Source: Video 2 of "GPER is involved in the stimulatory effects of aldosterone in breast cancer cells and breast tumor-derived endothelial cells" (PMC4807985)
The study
The authors test how the hormone aldosterone acts on SkBr3 human breast cancer cells and on endothelial cells derived from breast tumours (B-TEC), and what part the mineralocorticoid receptor, the membrane receptor GPER and the Na+/H+ exchanger NHE-1 play.

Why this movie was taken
It accompanies cell counts of SkBr3 cultures given vehicle or 10 pM aldosterone; this one is probably the aldosterone culture. Live cells in medium with 2.5% charcoal-stripped serum were kept at 37°C and 5% CO2. Single panel, transmitted light, greyscale, no fluorescent marker. Images were taken every 10 min for 24 h and are stated to play at 10 per second; many file frames are repeats. No clock is printed. Scale bar 100 µm. Red circles at fixed positions are overlays whose meaning is not explained.

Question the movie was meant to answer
How do the SkBr3 cells behave over a day under this treatment, and does their number change?

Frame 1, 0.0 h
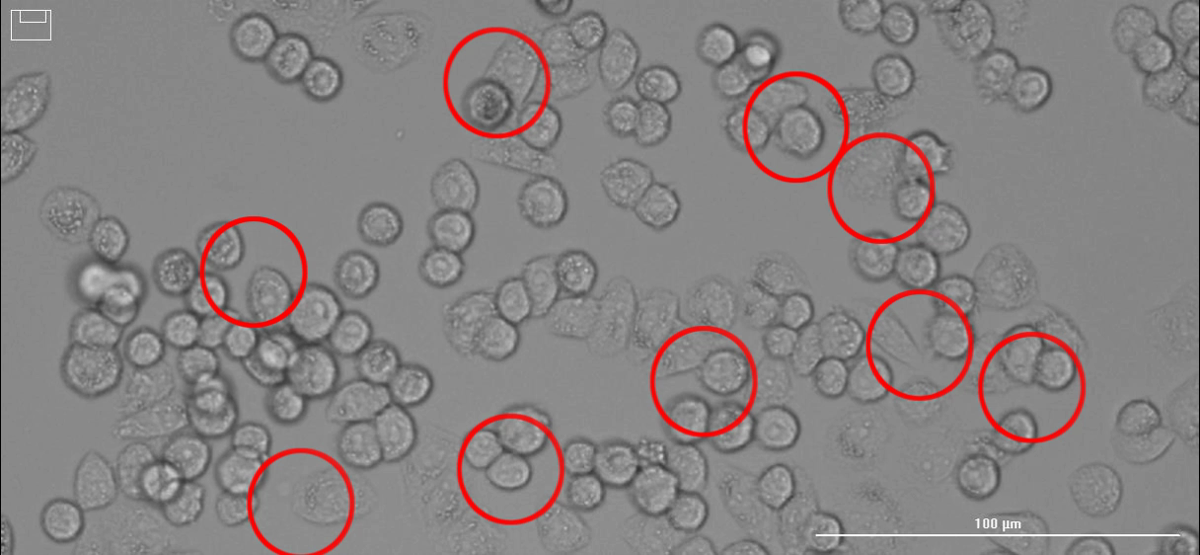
These are SkBr3 cells, a HER2-amplified, oestrogen-receptor-negative breast cancer line known to express the membrane receptor GPER. They lack functional E-cadherin, which fits the loose groups here, where cells touch and pile up without forming a sealed sheet. Each cell can attach, spread, round up to divide, or detach and die, so cell number reflects the balance of division and loss. Aldosterone classically binds the mineralocorticoid receptor, which then regulates transcription; the study asks whether GPER also takes part and whether the signal reaches NHE-1, which exports protons in exchange for sodium and can favour growth and motility by raising cytosolic pH. Charcoal stripping removes most serum steroids, leaving a low background for added hormone.

At the start the culture is subconfluent, with room to spread and divide. Many cells are compact and rounded, about 10–15 µm across, while others lie flat, thin and granular against the substrate, so adhesion varies widely. Rounding alone does not show mitosis, since weakly attached SkBr3 cells look similar, and touching pairs may be sisters or merely neighbours. One dark, coarsely textured round cell beside a spread cell in an upper circle could be dying or entering division; later frames must decide. No treatment response can be read from this starting state.

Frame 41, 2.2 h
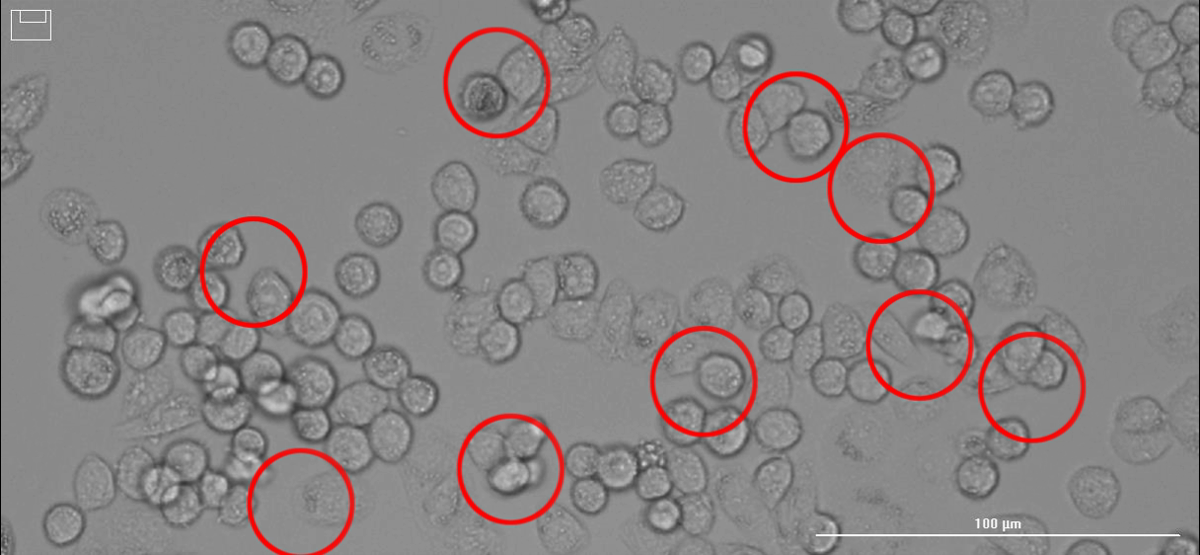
Most cells hold their places while a few divide or lift off, so this subconfluent culture is turning over locally rather than migrating as a group. In the lower middle chain, a large round cell beside a cluster of small vesicles becomes elongated and irregular by 0.7 h, blebs at about 1.1 h, and by 1.6 h has given way to two smaller bodies that are rounder by 2.2 h. The vesicle cluster was there before and persists beside them, so it is not the cell's own debris, and cytokinesis is the better reading.

Late in the interval, several more cells reach the same stage. A large round cell between the left cluster and the lower-left circle breaks into bright, blebbing bodies, one of the three cells in the lower circle becomes refractile and two-lobed, and a similar bright body appears in the lower right-hand circle. Each could be dividing or simply rising above the focal plane. The loose cells shifting over the left cluster show weak adhesion, so their movement need not be active crawling.

The dark round cell in the upper circle has neither divided nor respread. Its coarse texture may simply mark a granule-rich interphase cell, so two hours without division says little. The chain division is the one gain in number so far.

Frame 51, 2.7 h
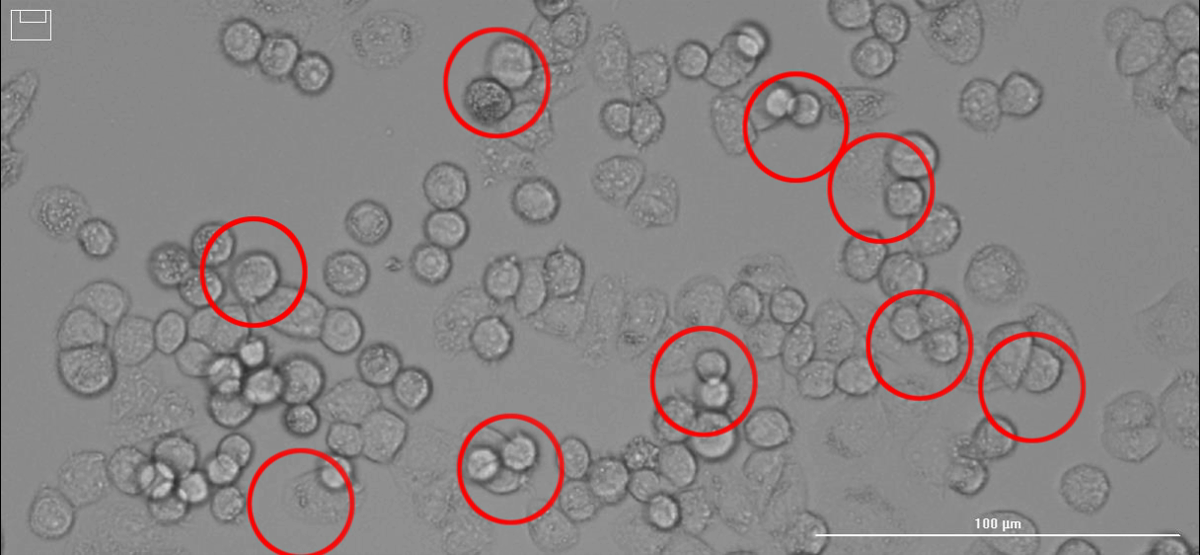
Several SkBr3 cells complete division within this half hour, giving clear local gains in number. In the upper-right and central circles, a single large round cell, about 13 µm across, is replaced by two adjoining bodies about 9–10 µm wide. That size fits one volume split in two by actomyosin-driven cytokinesis, although the furrow itself is not caught here.

The bright bodies left open earlier, in the lower and lower right-hand circles, have also resolved into pairs, so division is now more likely than simple lifting. The blebbing cell beside the lower-left circle has likewise become two compact bright bodies, making five probable divisions in one short burst. The daughters are still rounded and refractile, not yet respread.

In the left circle, a tapered, flatter cell has become round, as has the spread neighbour of the dark cell. Both may be entering mitosis, but weakened adhesion would look the same. The dark cell remains undivided.

Loss continues too: the bright, folded mass over the left cluster has gone, probably detached or drifted away. Without the control, this cannot be credited to aldosterone.

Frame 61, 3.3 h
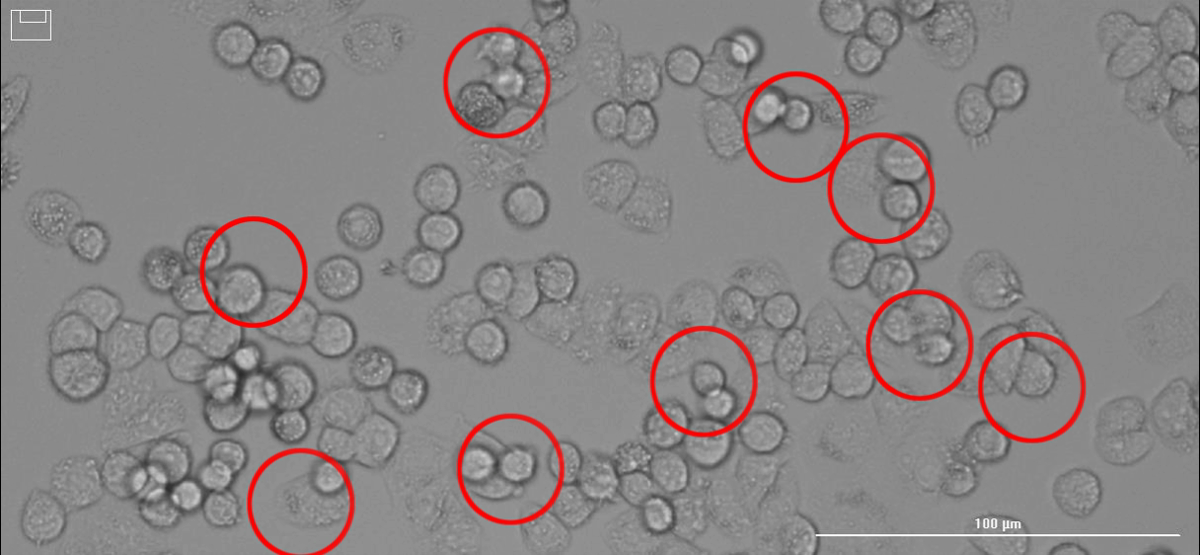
The spread neighbour of the dark cell has now probably divided. It had rounded by 2.7 h, and in the upper circle two smaller bright bodies take its place, so that rounding looks like entry into mitosis rather than weakened adhesion. The dark cell beside it is still whole; with no sign that it ever entered mitosis, it is most simply an interphase cell.

In the left circle, the other candidate has lost its tapered foot and become a smooth sphere about 13 µm across, with no furrow. Such rounding fits mitotic entry, when cells typically dismantle adhesions and stiffen their actin cortex, but it has not yet divided. In the circle touching the upper-right one, a large round cell shows a pale band across its middle, already faint at 2.7 h, possibly a metaphase plate seen edge-on, though an overlapping cell edge could look similar.

Most earlier pairs stay side by side and rounded, so respreading lags behind division. The shared sideways shift of the whole field is stage drift, not migration. Divisions in this interval add locally, with no obvious new loss.

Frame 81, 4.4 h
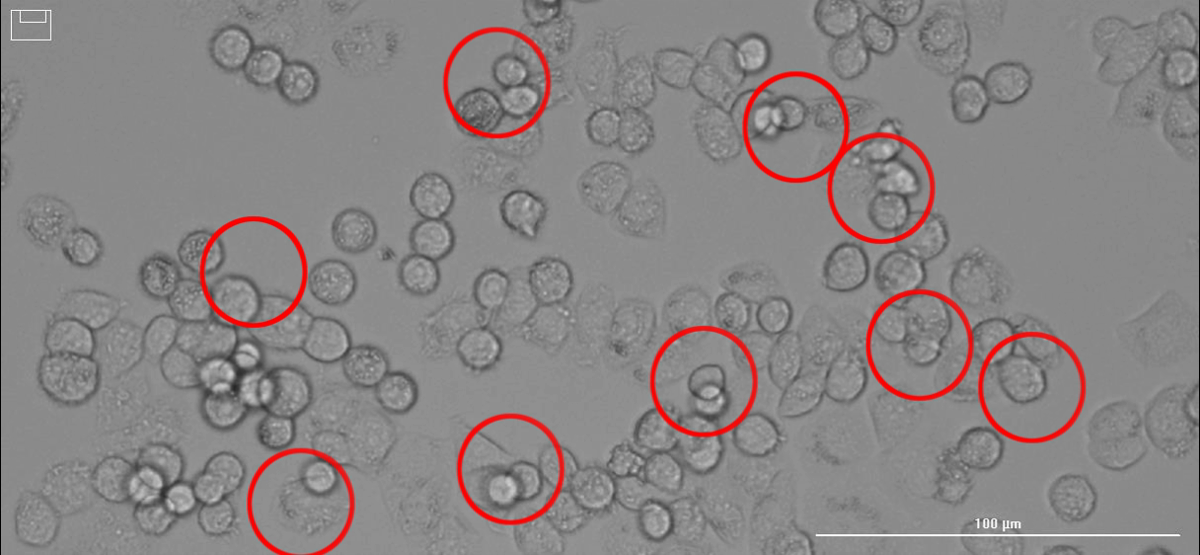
The banded round cell beside the upper-right circle now probably divides, which strengthens the metaphase-plate reading. It is still whole at 3.8 h, its band no longer clear, and by the next image at 4.4 h it has given way to two bright, irregular bodies with small bulges at the edge. Images come about half an hour apart, longer than anaphase and furrowing usually take, so the split itself falls between them. Cortical blebbing is common in cytokinesis, but early death could look similar until the outcome appears.

The left-circle sphere is still undivided at least 1.7 h after rounding, so a delayed mitosis or simple weak adhesion is now likelier. In the rightmost circle, a polygonal cell becomes rounder with a sharper edge, another possible mitotic entry.

Adhesion also increases elsewhere: below the left cluster, a small group thins and loses edge contrast as it spreads, while an isolated central cell extends a pointed protrusion. The upper-circle daughters remain rounded, and the dark cell stays unchanged.

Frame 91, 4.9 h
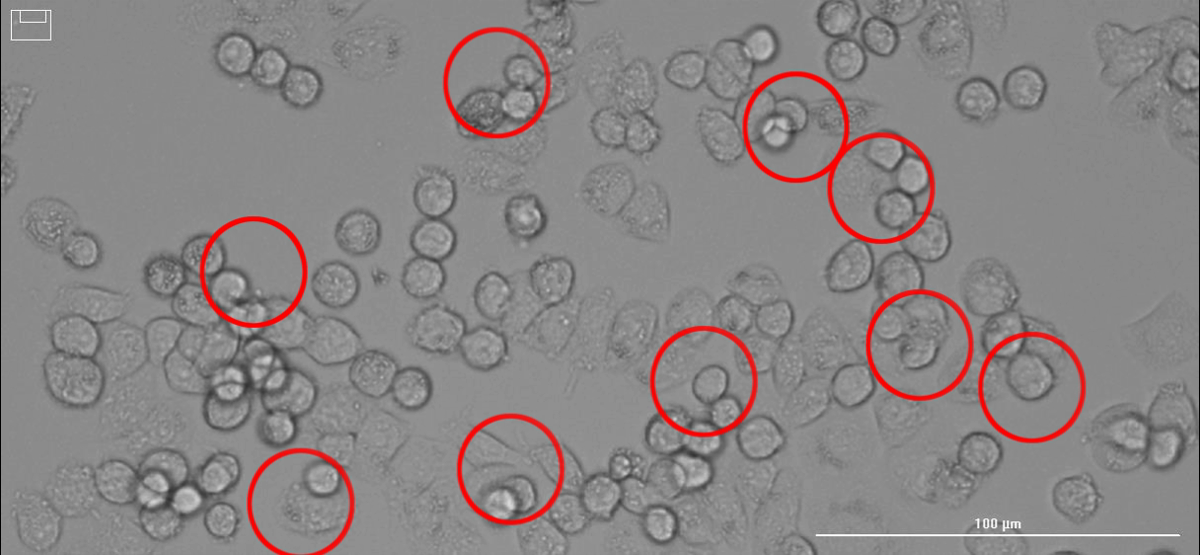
Three SkBr3 divisions resolve in this interval. The left-circle sphere, about 13 µm across, gives way to a round cell about 10 µm wide and a bright, irregular partner lying partly over the cluster, with a small bleb beside them, so its rounding was mitotic. Beside the upper-right circle, the two blebbing bodies of 4.4 h have become two compact, smoother cells, which favours cytokinesis over death. Just below the central circle, a large round cell that showed a band at 4.4 h is replaced by two bright bodies side by side, a further probable division.

The left-circle cell took about two hours from rounding to division on this time scale. That could reflect slow chromosome attachment and a delayed spindle checkpoint, but with images half an hour apart and no chromosome marker, mitotic entry is only roughly placed.

Adhesion moves both ways. Next to the left-circle division, a rounded neighbour flattens into a tapered shape, and the thin group below the cluster becomes broader and more angular. Near the centre, a flat cell gathers into a thicker, rough-edged body, possibly entering mitosis, while the isolated cell there has lost its pointed protrusion, which was therefore transient. The rightmost-circle candidate remains round and undivided.

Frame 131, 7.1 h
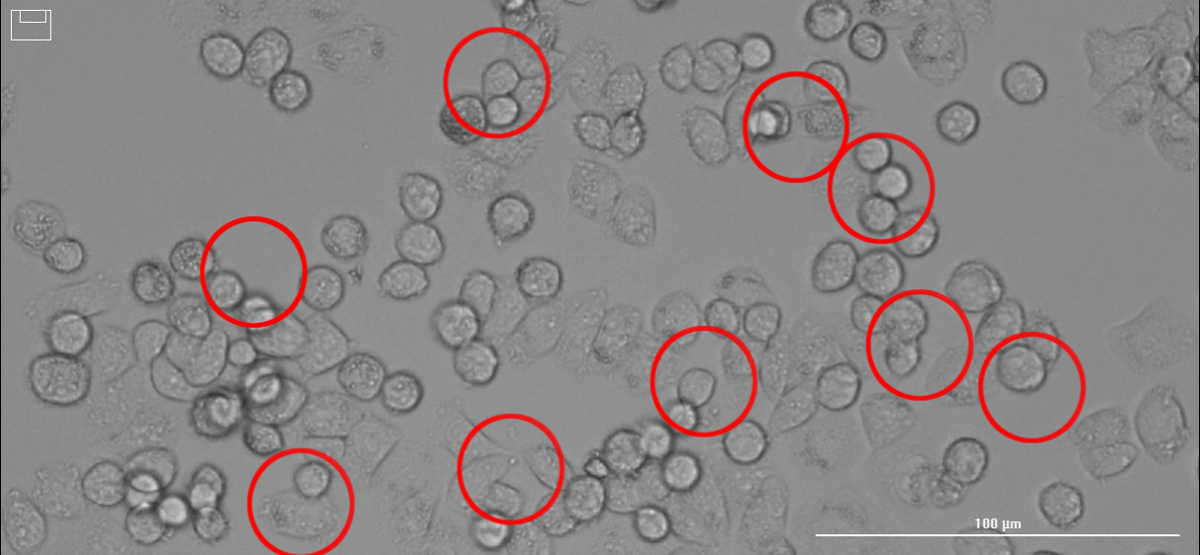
Respreading now catches up with division: several rounded daughters regain adhesion, as cells usually do after mitosis by rebuilding integrin contacts and letting the cortex relax. In the lower circle, one bright body is replaced by a thin spread cell while its partner stays round just below. One upper-circle daughter also broadens, and in the lower right-hand circle one daughter appears to thin out while its sister stays rounded against a granular neighbour.

The left-circle division holds up: its irregular partner becomes a smooth round cell and the bleb disappears. The pair below the central circle also persists as two smooth bodies.

The bright bodies seen at the right edge at 4.9 h are gone by 5.5 h. They had been lying over two thin cells that already shared a border, so they were loose cells passing by rather than daughters that flattened.

The rightmost-circle cell elongates and then rounds again, still undivided, so fluctuating adhesion now explains it better than mitosis. The isolated central cell bulges repeatedly before smoothing, probably through cortical blebbing. Its rough-edged neighbour has rounded and may be entering mitosis. The dark cell remains undivided.

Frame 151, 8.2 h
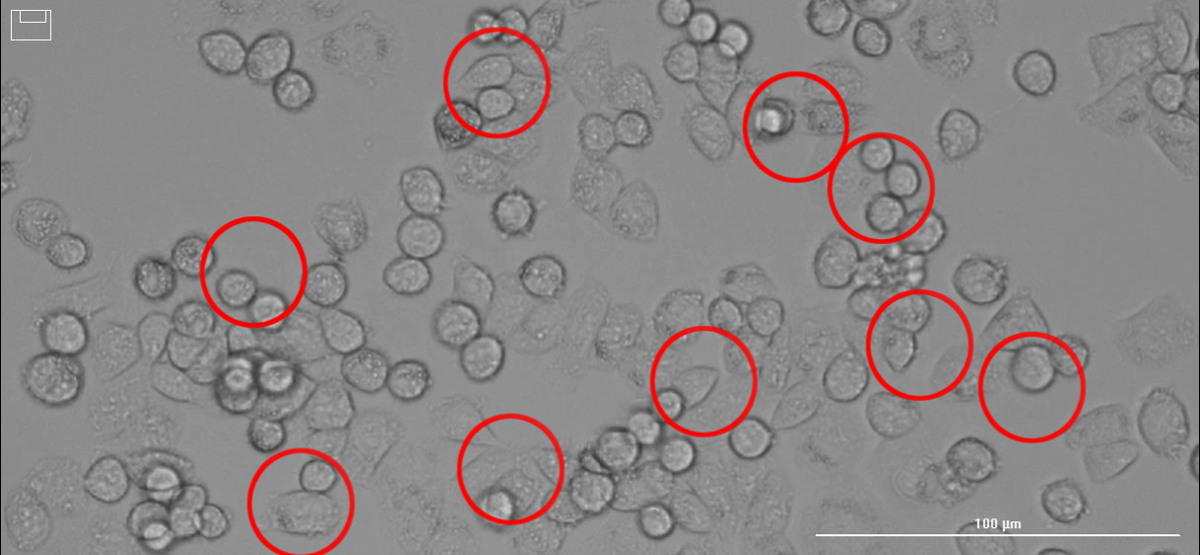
One SkBr3 cell enters a violent blebbing phase. Just below the two upper right-hand circles, a smooth round cell about 13 µm across is still intact at 7.6 h, but a wider heap of bright vesicles occupies its place by 8.2 h. In apoptosis, caspases typically cleave ROCK1, and the resulting myosin contraction drives blebbing and fragmentation. Blebs also form during cytokinesis and spreading (PMC6391022), however, and the banded cell that blebbed at 4.4 h became two smooth daughters. Division is therefore at least as likely as death here. Its round neighbour stays whole, so a single cell is involved.

The dark cell by the upper circle is still in one piece and its lower edge tapers to a short foot, so it is attached. Not dividing in eight hours is ordinary for an interphase cell and needs no arrest.

Respreading continues: the upper-circle daughter becomes lens-shaped, while cells in the central and lower right-hand circles grow pointed ends, as adhesion presumably rebuilds. The rightmost-circle cell remains round and undivided. Bright cells shift over the left cluster, so their pairing there is not evidence of division.

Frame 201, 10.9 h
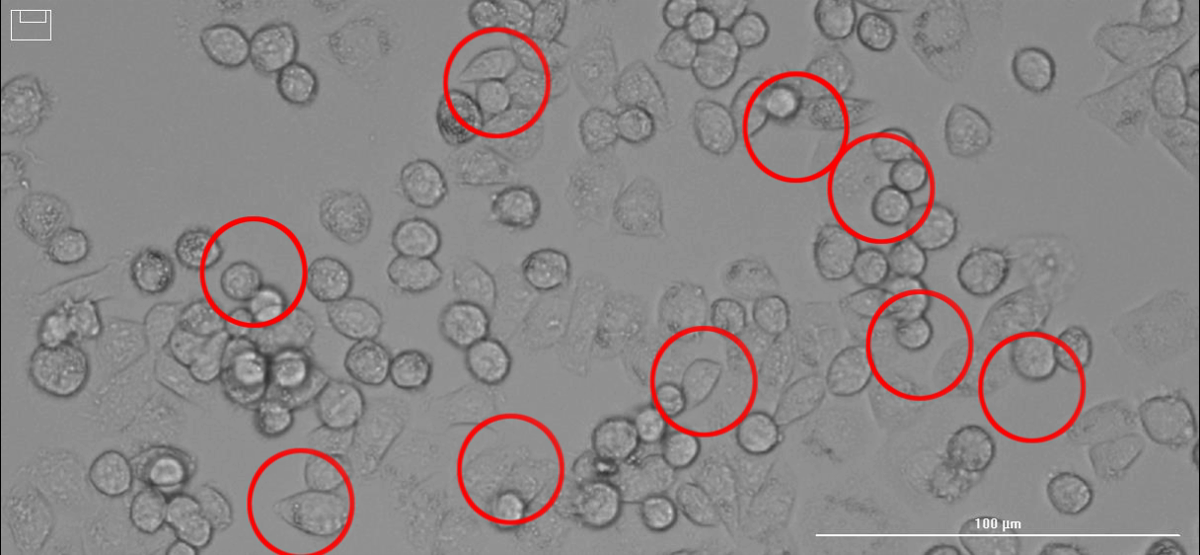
The cell that blebbed has probably divided: just below the two upper right-hand circles, the heap of vesicles gives way by 8.7 h to two smooth round cells, each about 10 µm wide, which stay intact to 10.9 h. Dying fragments would not be expected to become paired smooth cells, so the vesicles fit vigorous cortical blebbing during cytokinesis, when actomyosin pressure pushes out weak patches of membrane. The culture therefore gained a cell there.

At the left edge, a round cell becomes two blebbed, irregular lobes by 10.9 h. It is probably following the same course, though death remains possible until the outcome appears.

Respreading continues slowly: the round cell in the lower-left circle flattens over one to two hours, and one of three cells in an upper right-hand circle also thins. Conversely, a pointed cell in the circle below them rounds up, and an angular cell beneath the left cluster does too, perhaps entering mitosis. The dark cell and the rightmost-circle cell remain undivided.

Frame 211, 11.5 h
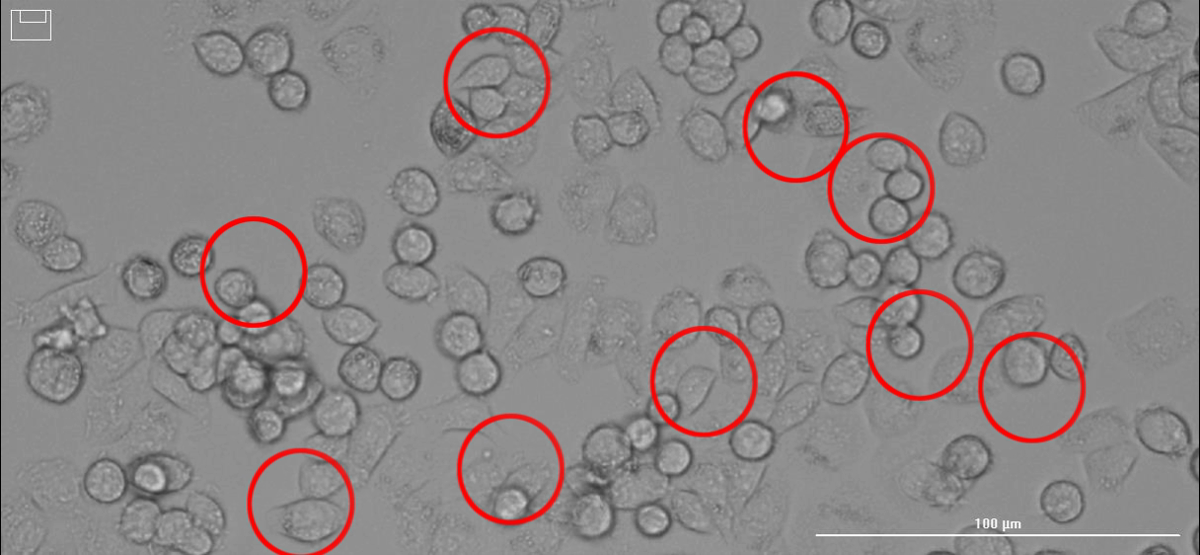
The left-edge SkBr3 cell is still in a violently blebbing phase. Its bulges have spread into a wider, more angular heap, but the bright lobes fall into two separate groups beside an intact round neighbour, as expected if a furrow has already parted two daughters. The earlier heap that resolved into two smooth cells also shows that blebbing alone does not mean death. Cytokinesis is therefore the better reading, with apoptosis open until smooth daughters appear or the pieces disperse.

Elsewhere adhesion keeps shifting. To the right of the left cluster, one oval cell tapers to a point and a rounder neighbour becomes angular, probably as new substrate contacts pull on the cortex, while the round cell in the lower-left circle continues to thin. In contrast, the granular cell at the edge of an upper right-hand circle gathers into a compact oval.

Below the cluster, a bright round cell slides off-centre over a flat, lens-shaped cell, showing that it rests loosely on top. The newly rounded cell beneath the cluster has not divided, and no new daughter pair is clear.

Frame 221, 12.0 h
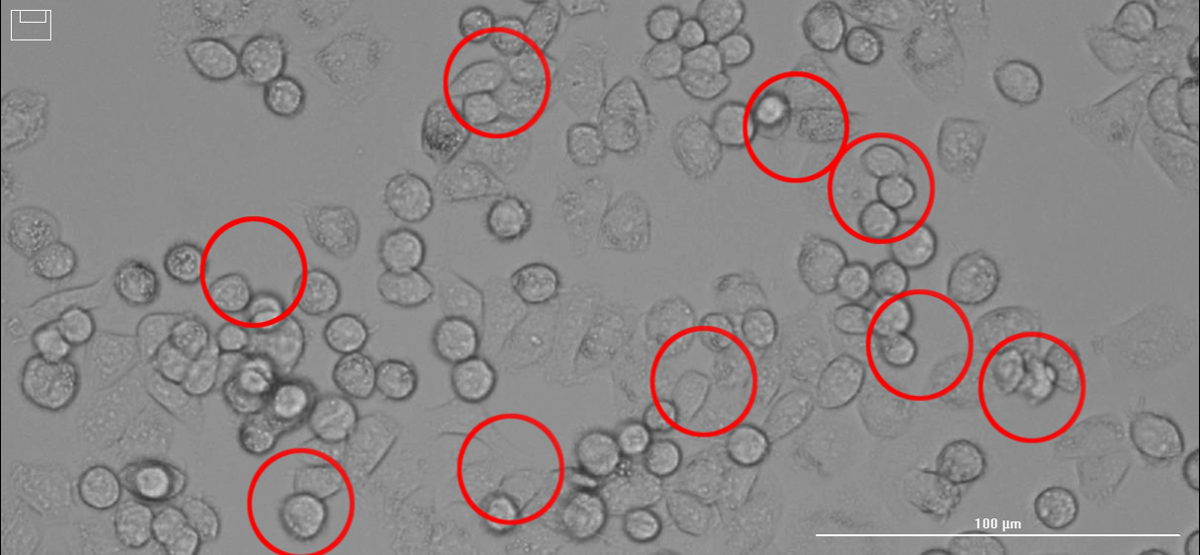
The left-edge SkBr3 cell has probably completed cytokinesis: its violent blebbing subsides, and two smooth round cells, each about 9–10 µm wide, replace the heap beside the intact larger neighbour. Like several earlier divisions, it passed through a heap of bulges and ended as a pair, so vigorous cortical blebbing appears common at division in this culture.

The rightmost-circle cell, round for hours, now breaks into bright, bulging lobes within half an hour. It may be dividing after all, which would weaken my reading of simple fluctuating adhesion, although death remains open until smooth daughters appear.

More cells may be entering mitosis. In the lower-left circle, a flat cell becomes a sharp-edged sphere about 13 µm across, reversing its recent spreading. A round cell on the right flank of the left cluster shows a pale diagonal band, possibly a metaphase plate. The dark cell, in contrast, is flattening: it broadens and loses edge contrast as it gains contact with the substrate.

